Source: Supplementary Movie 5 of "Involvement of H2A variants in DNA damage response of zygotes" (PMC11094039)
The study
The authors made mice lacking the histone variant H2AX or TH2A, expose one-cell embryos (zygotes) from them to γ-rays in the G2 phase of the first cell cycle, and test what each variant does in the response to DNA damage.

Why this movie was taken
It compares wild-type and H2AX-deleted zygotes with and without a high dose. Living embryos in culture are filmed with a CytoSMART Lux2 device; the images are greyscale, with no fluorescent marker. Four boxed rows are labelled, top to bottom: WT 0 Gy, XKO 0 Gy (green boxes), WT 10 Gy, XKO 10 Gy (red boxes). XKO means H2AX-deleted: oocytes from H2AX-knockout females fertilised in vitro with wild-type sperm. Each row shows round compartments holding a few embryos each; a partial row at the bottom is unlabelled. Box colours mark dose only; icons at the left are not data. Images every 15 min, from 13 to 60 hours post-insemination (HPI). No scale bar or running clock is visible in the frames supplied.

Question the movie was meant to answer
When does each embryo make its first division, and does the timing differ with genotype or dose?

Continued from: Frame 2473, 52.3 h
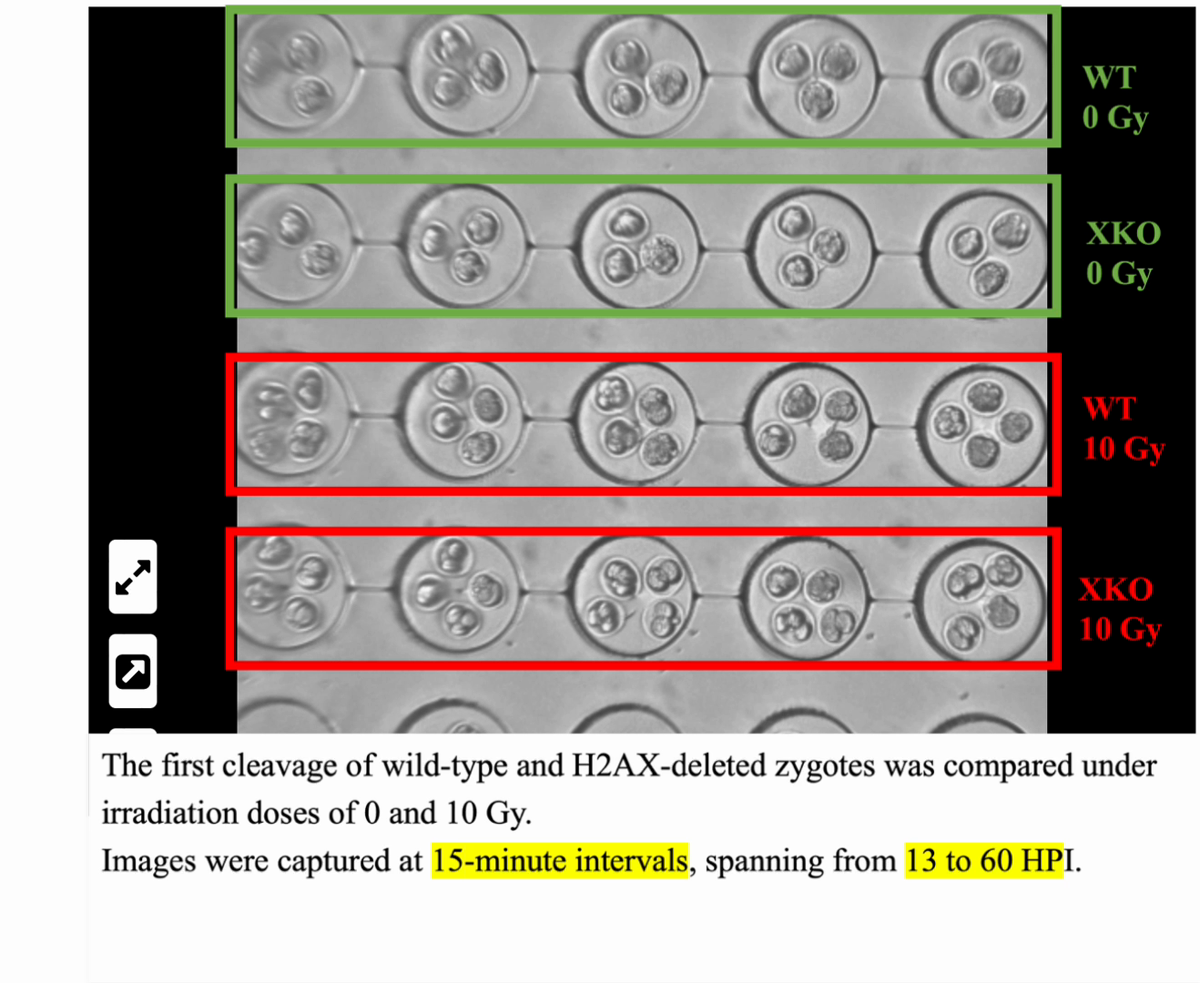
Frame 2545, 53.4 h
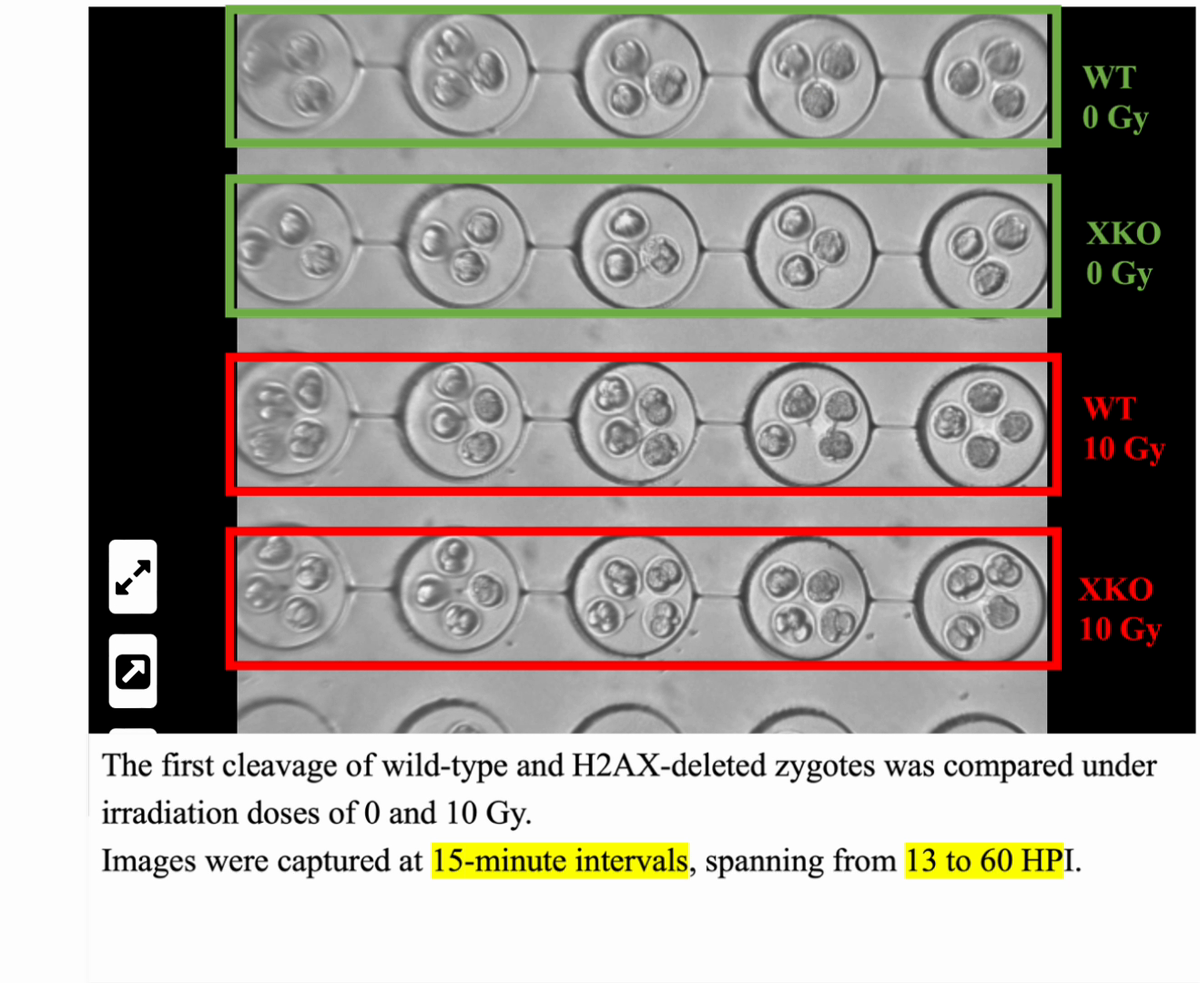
Compaction is probably spreading through the unirradiated embryos of both genotypes. Two more XKO embryos lose their lobes and become smooth by about 53 h. The leading WT embryo, finely lobed near 52 h, is smooth again by 53.4 h, as expected if its blastomeres rounded for mitosis and then re-flattened. Adhesion drawing the cells together would explain outlines that stay smooth while irradiated neighbours in the same field keep distinct lobes. No cell contacts are labelled, so blastomeres merely settling after division cannot be excluded.

Most irradiated embryos keep their lobes, and I see no new first cleavage in either genotype; one blurred XKO embryo only rearranges its boundaries. Their stable outlines argue against rapid fragmentation at this moment, although a cell that fragmented earlier would look equally stable. The irregular embryos may be in a damage-prolonged interphase or no longer developing; an hour with so little change cannot separate these, nor reveal an H2AX-dependent difference.

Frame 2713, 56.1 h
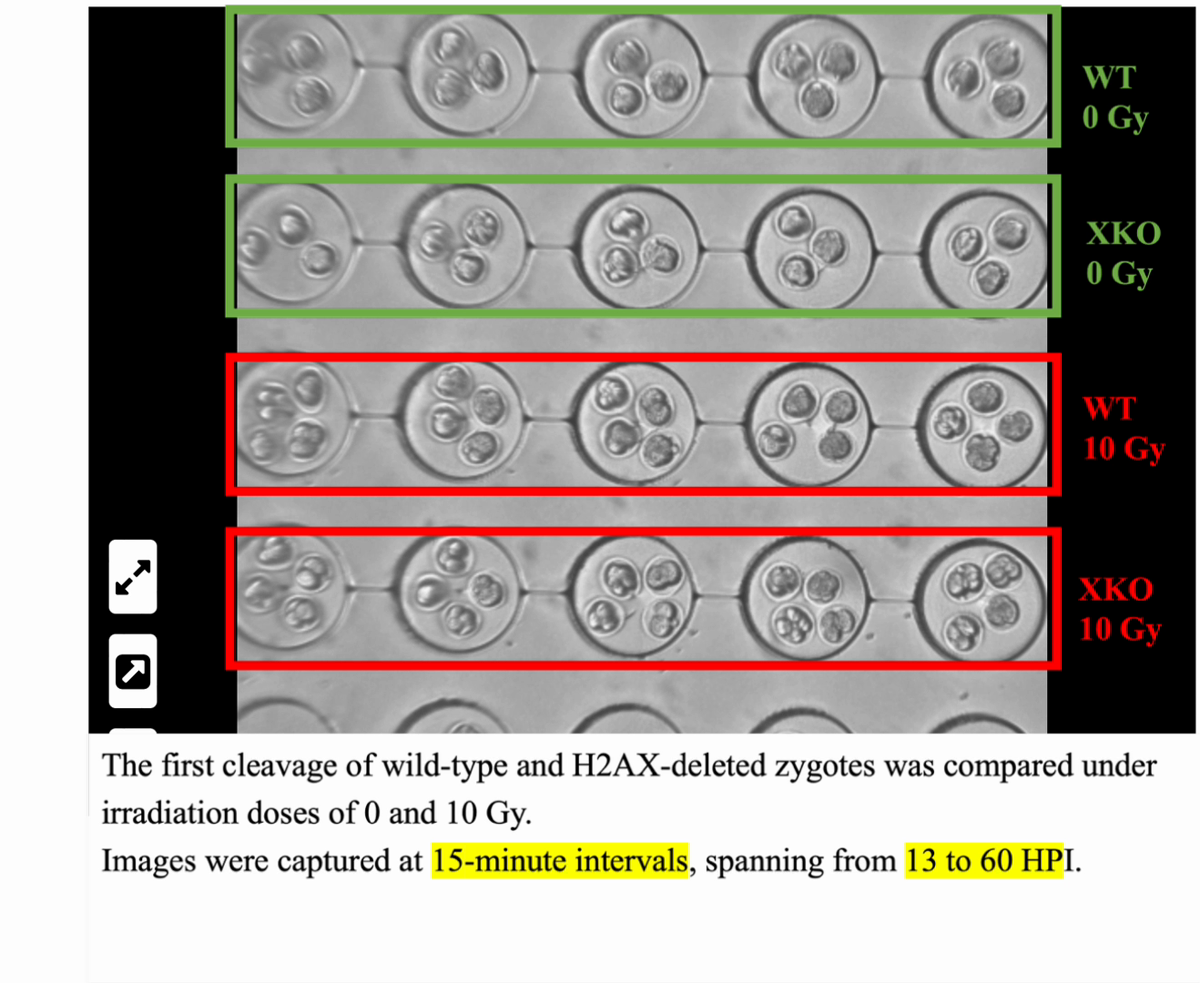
Some smooth unirradiated embryos are now dividing again, probably a fourth cleavage. Three XKO embryos that had been smooth for one to four hours become lobed near 54.5–55 h, another follows near 55.4 h, and a smooth WT embryo does so from about 54 h. Blastomeres rounding up for mitosis inside a compacted embryo would give this change (PMC2781390). Other controls stay smooth, which supports compaction more than a brief resettling, though no cell count is possible.

Several irradiated XKO embryos also divide. One that cleaved at about 20 h and again at 42 h gains more lobes near 54.5 h, probably a third cleavage; an embryo first released at 37 h begins its second near 55.7 h; and one that had stayed two-cell since 17 h changes only near 55.9 h. The second cycle in irradiated XKO therefore ranges from about 18 to nearly 39 h, so damaged embryos differ greatly in how long they are held after the first mitosis.

In WT 10 Gy, two rounded embryos develop clefts near 55 h. Both first cleaved at 30–34 h, so this is a later division or fragmentation rather than a late release from G2. Several other irradiated embryos remain unchanged.

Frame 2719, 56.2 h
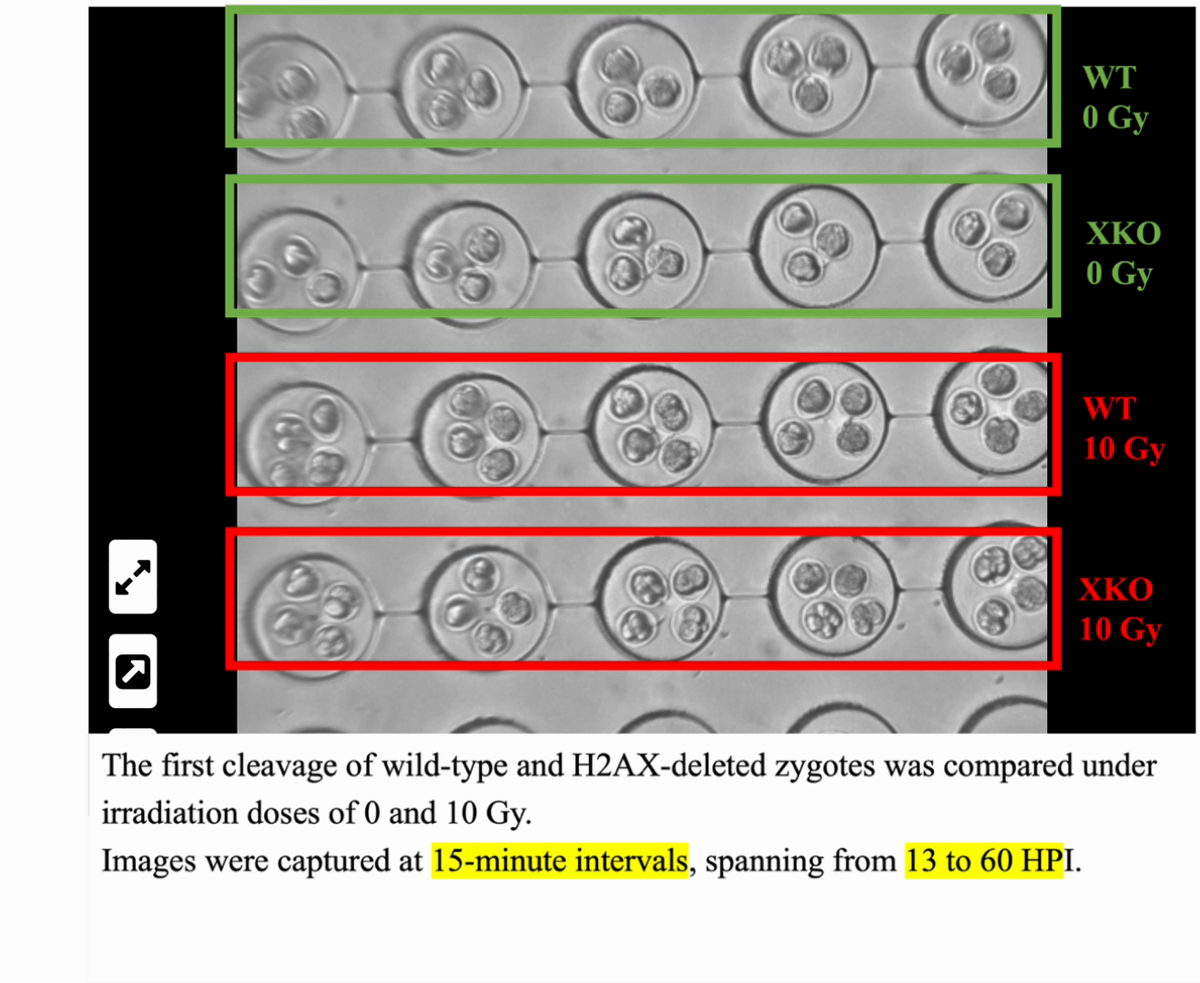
No embryo in any group visibly divides or fragments over these few minutes, which span less than one 15-minute capture interval. The embryos and their compartments move and turn together by about four degrees, so the whole dish was displaced, and none of that shift is embryo movement or a response to damage.

The embryos keep their form through the disturbance. The irradiated XKO embryos that recently gained lobes are still lobed, and the irradiated WT embryo that developed clefts near 55 h still has them. Lobes that hold their arrangement while the dish moves are probably real cell boundaries rather than a passing view of overlapping blastomeres, but this still does not separate cleavage from completed fragmentation. The smooth unirradiated embryos are also still smooth. From here, the changed angle and the partial loss of embryos at the row ends could mimic small shape changes, so I would score only clear new boundaries.

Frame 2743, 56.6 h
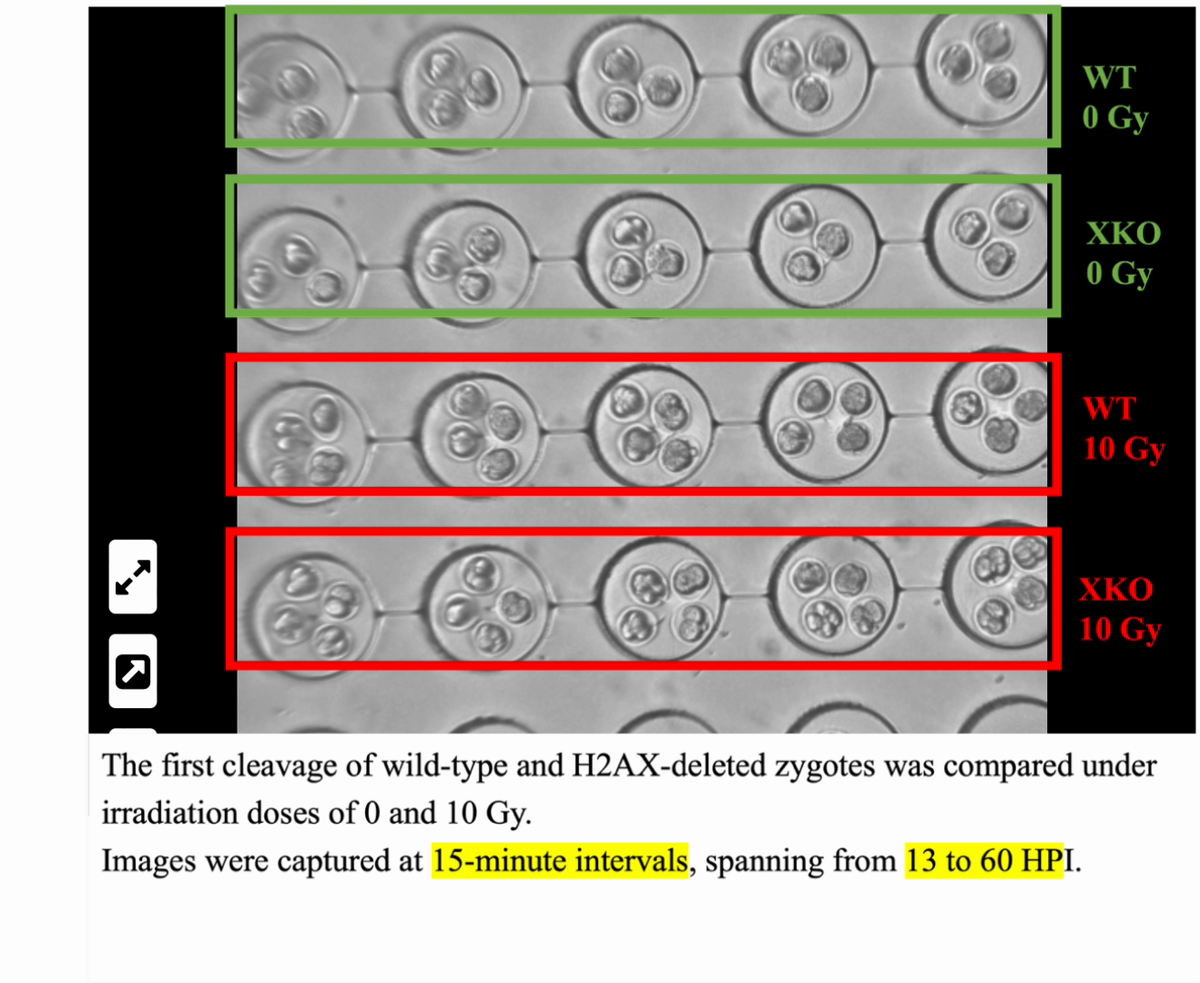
Most embryos are between divisions over this interval of about 25 minutes, but a few are caught changing. In the unirradiated XKO group, an embryo that became lobed again near 55 h rearranges its cells, and another does so less strongly, as expected while blastomeres of one embryo divide out of step. In irradiated XKO, one four-lobed embryo shifts its lobes and may be dividing. Mouse blastomeres spend many hours between divisions, so only cells already entering mitosis would change shape this fast.

The other lobes gained by irradiated XKO embryos since about 54 h, and the clefts in the irradiated WT embryo, keep their arrangement now that the dish is nearly steady. Their persistence fits completed cleavage, with adjoining cells in interphase, but fragments that have stopped forming would look the same. A small bleb-like sphere beside one irregular irradiated WT embryo also persists without enlarging; it could be a polar body or a fragment. The interval adds no evidence of an H2AX-dependent difference.

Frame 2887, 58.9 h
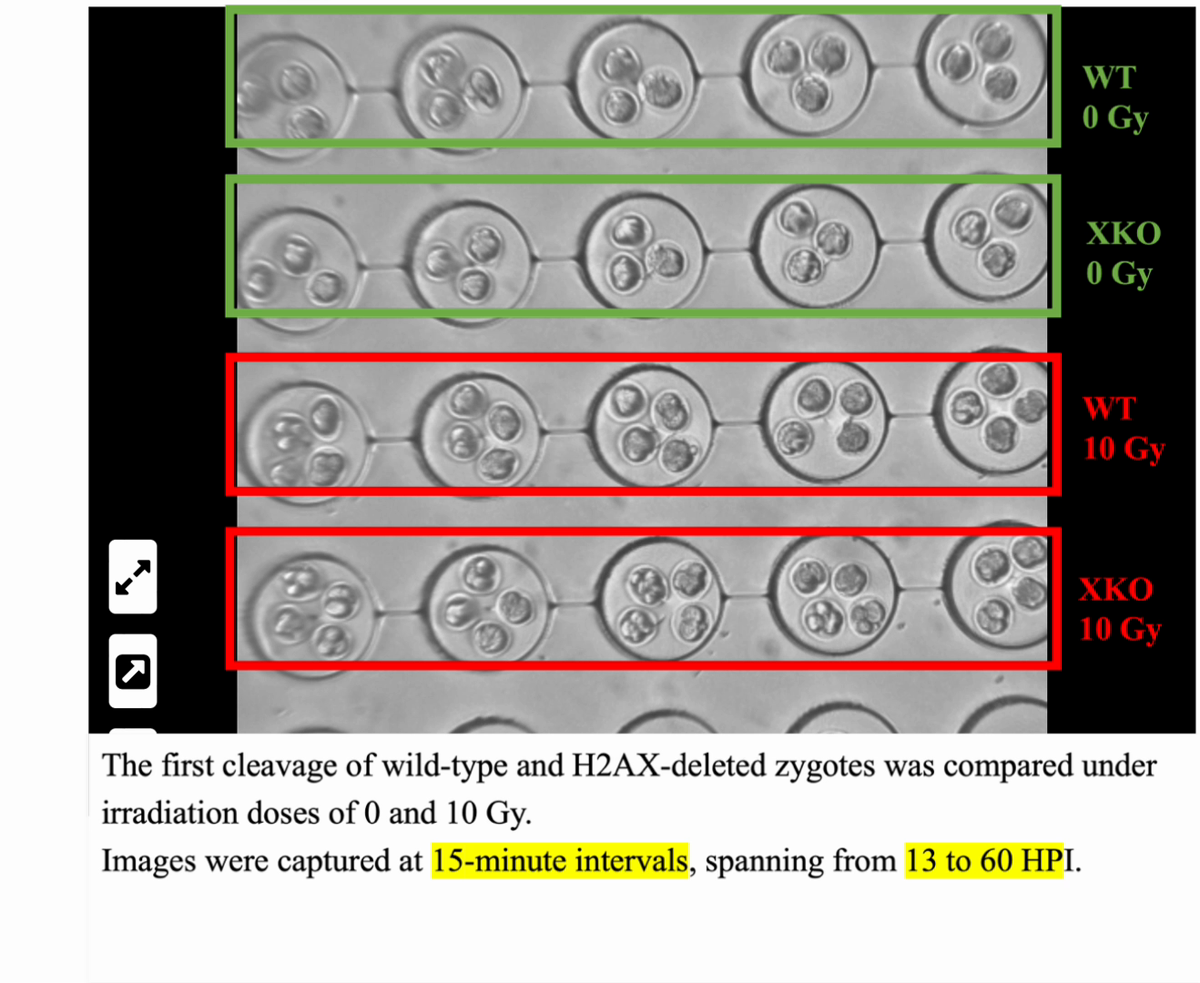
The last undivided WT zygote now leaves G2: a rounded, slightly out-of-focus WT 10 Gy cell elongates from about 58.0 h and has two lobes by 58.5 h, which persist to 58.9 h. If it is true cleavage, mitosis remained possible more than 40 h after the controls divided.

Other irradiated embryos are still cleaving. In XKO 10 Gy, an embryo first released near 40 h separates its two blastomeres from about 56.9 h and becomes multilobed near 58.3 h, an interval of about 18 h that fits a second cleavage. Another XKO embryo, blurred, gains lobes by 58.5 h, and two more add lobes between 56.9 and 57.7 h. In WT 10 Gy, one smooth embryo becomes lobed from about 58.0–58.3 h; many small, uneven lobes would also fit fragmentation.

One unirradiated XKO embryo that had been smooth for several hours becomes finely lobed from about 58.0 h, probably a division within a compacted embryo, and others stay smooth. Continued division does not show that the breaks were repaired, and these late events do not separate the genotypes; the earlier XKO release remains the main hint of an H2AX role.

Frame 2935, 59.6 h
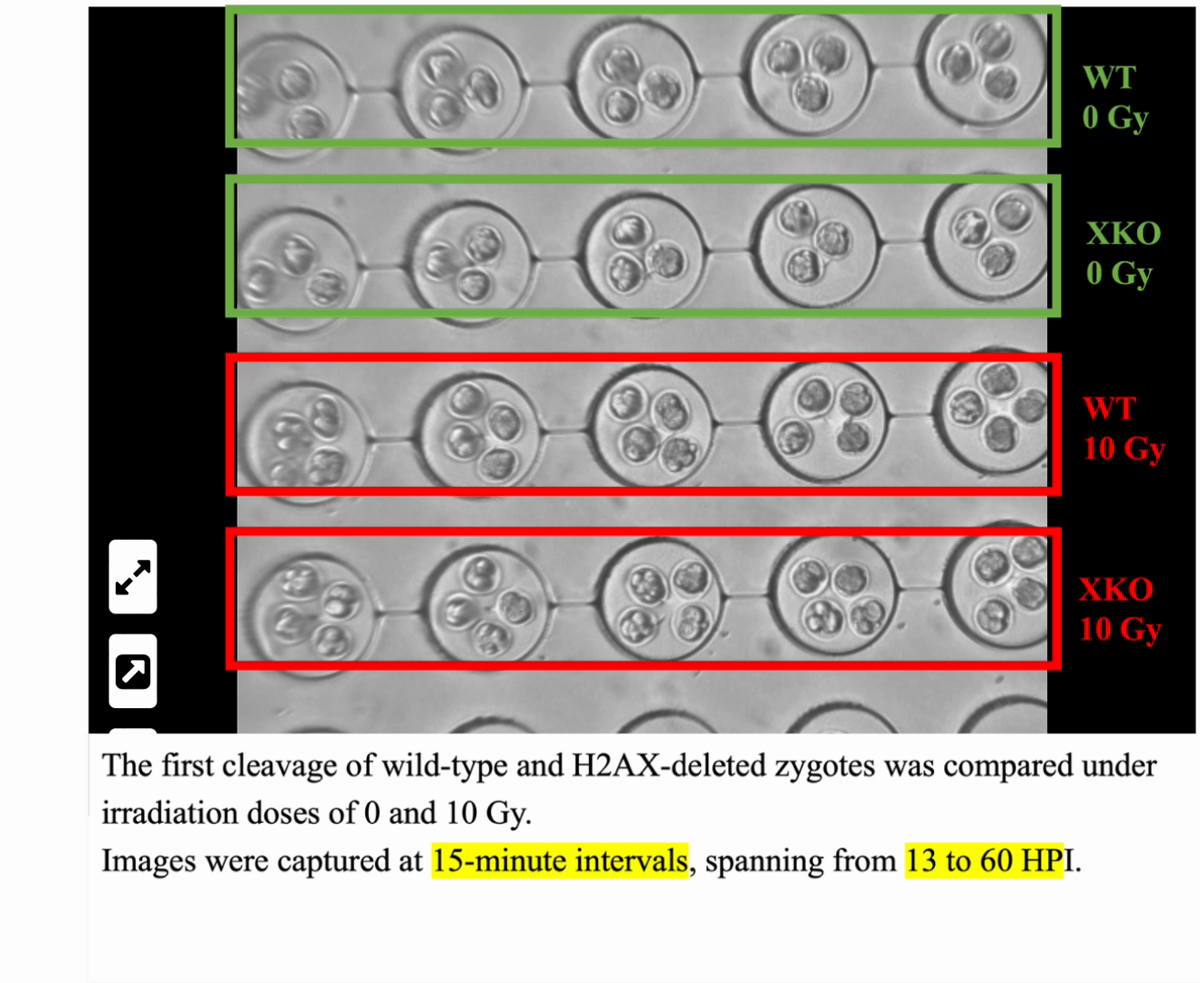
A few blastomeres are still dividing near the end of the recording, in undamaged and irradiated embryos alike. In unirradiated XKO, one embryo in the last compartment gains distinct bright lobes from about 59.2 h and keeps them, probably another asynchronous cleavage. In WT 10 Gy, one embryo with a single smooth main lobe gains boundaries from about 59.1 h, which persist to 59.6 h. A delayed cleavage is plausible, but so recent a change could also be fragmentation. One irradiated XKO embryo also looks more subdivided, less certainly.

Another irradiated WT embryo that was finely lobed at 58.9 h looks smoother by 59.6 h. Such reversal suggests its blastomeres shifted or rounded up and resettled, so lobing alone is weak evidence of completed division.

Overall, 10 Gy delays first cleavage in both genotypes, and more XKO zygotes release early. That fits H2AX helping sustain G2 arrest without being its only support, because XKO zygotes that missed the early release were held as long as WT or longer. Neither repair nor embryo viability is shown.

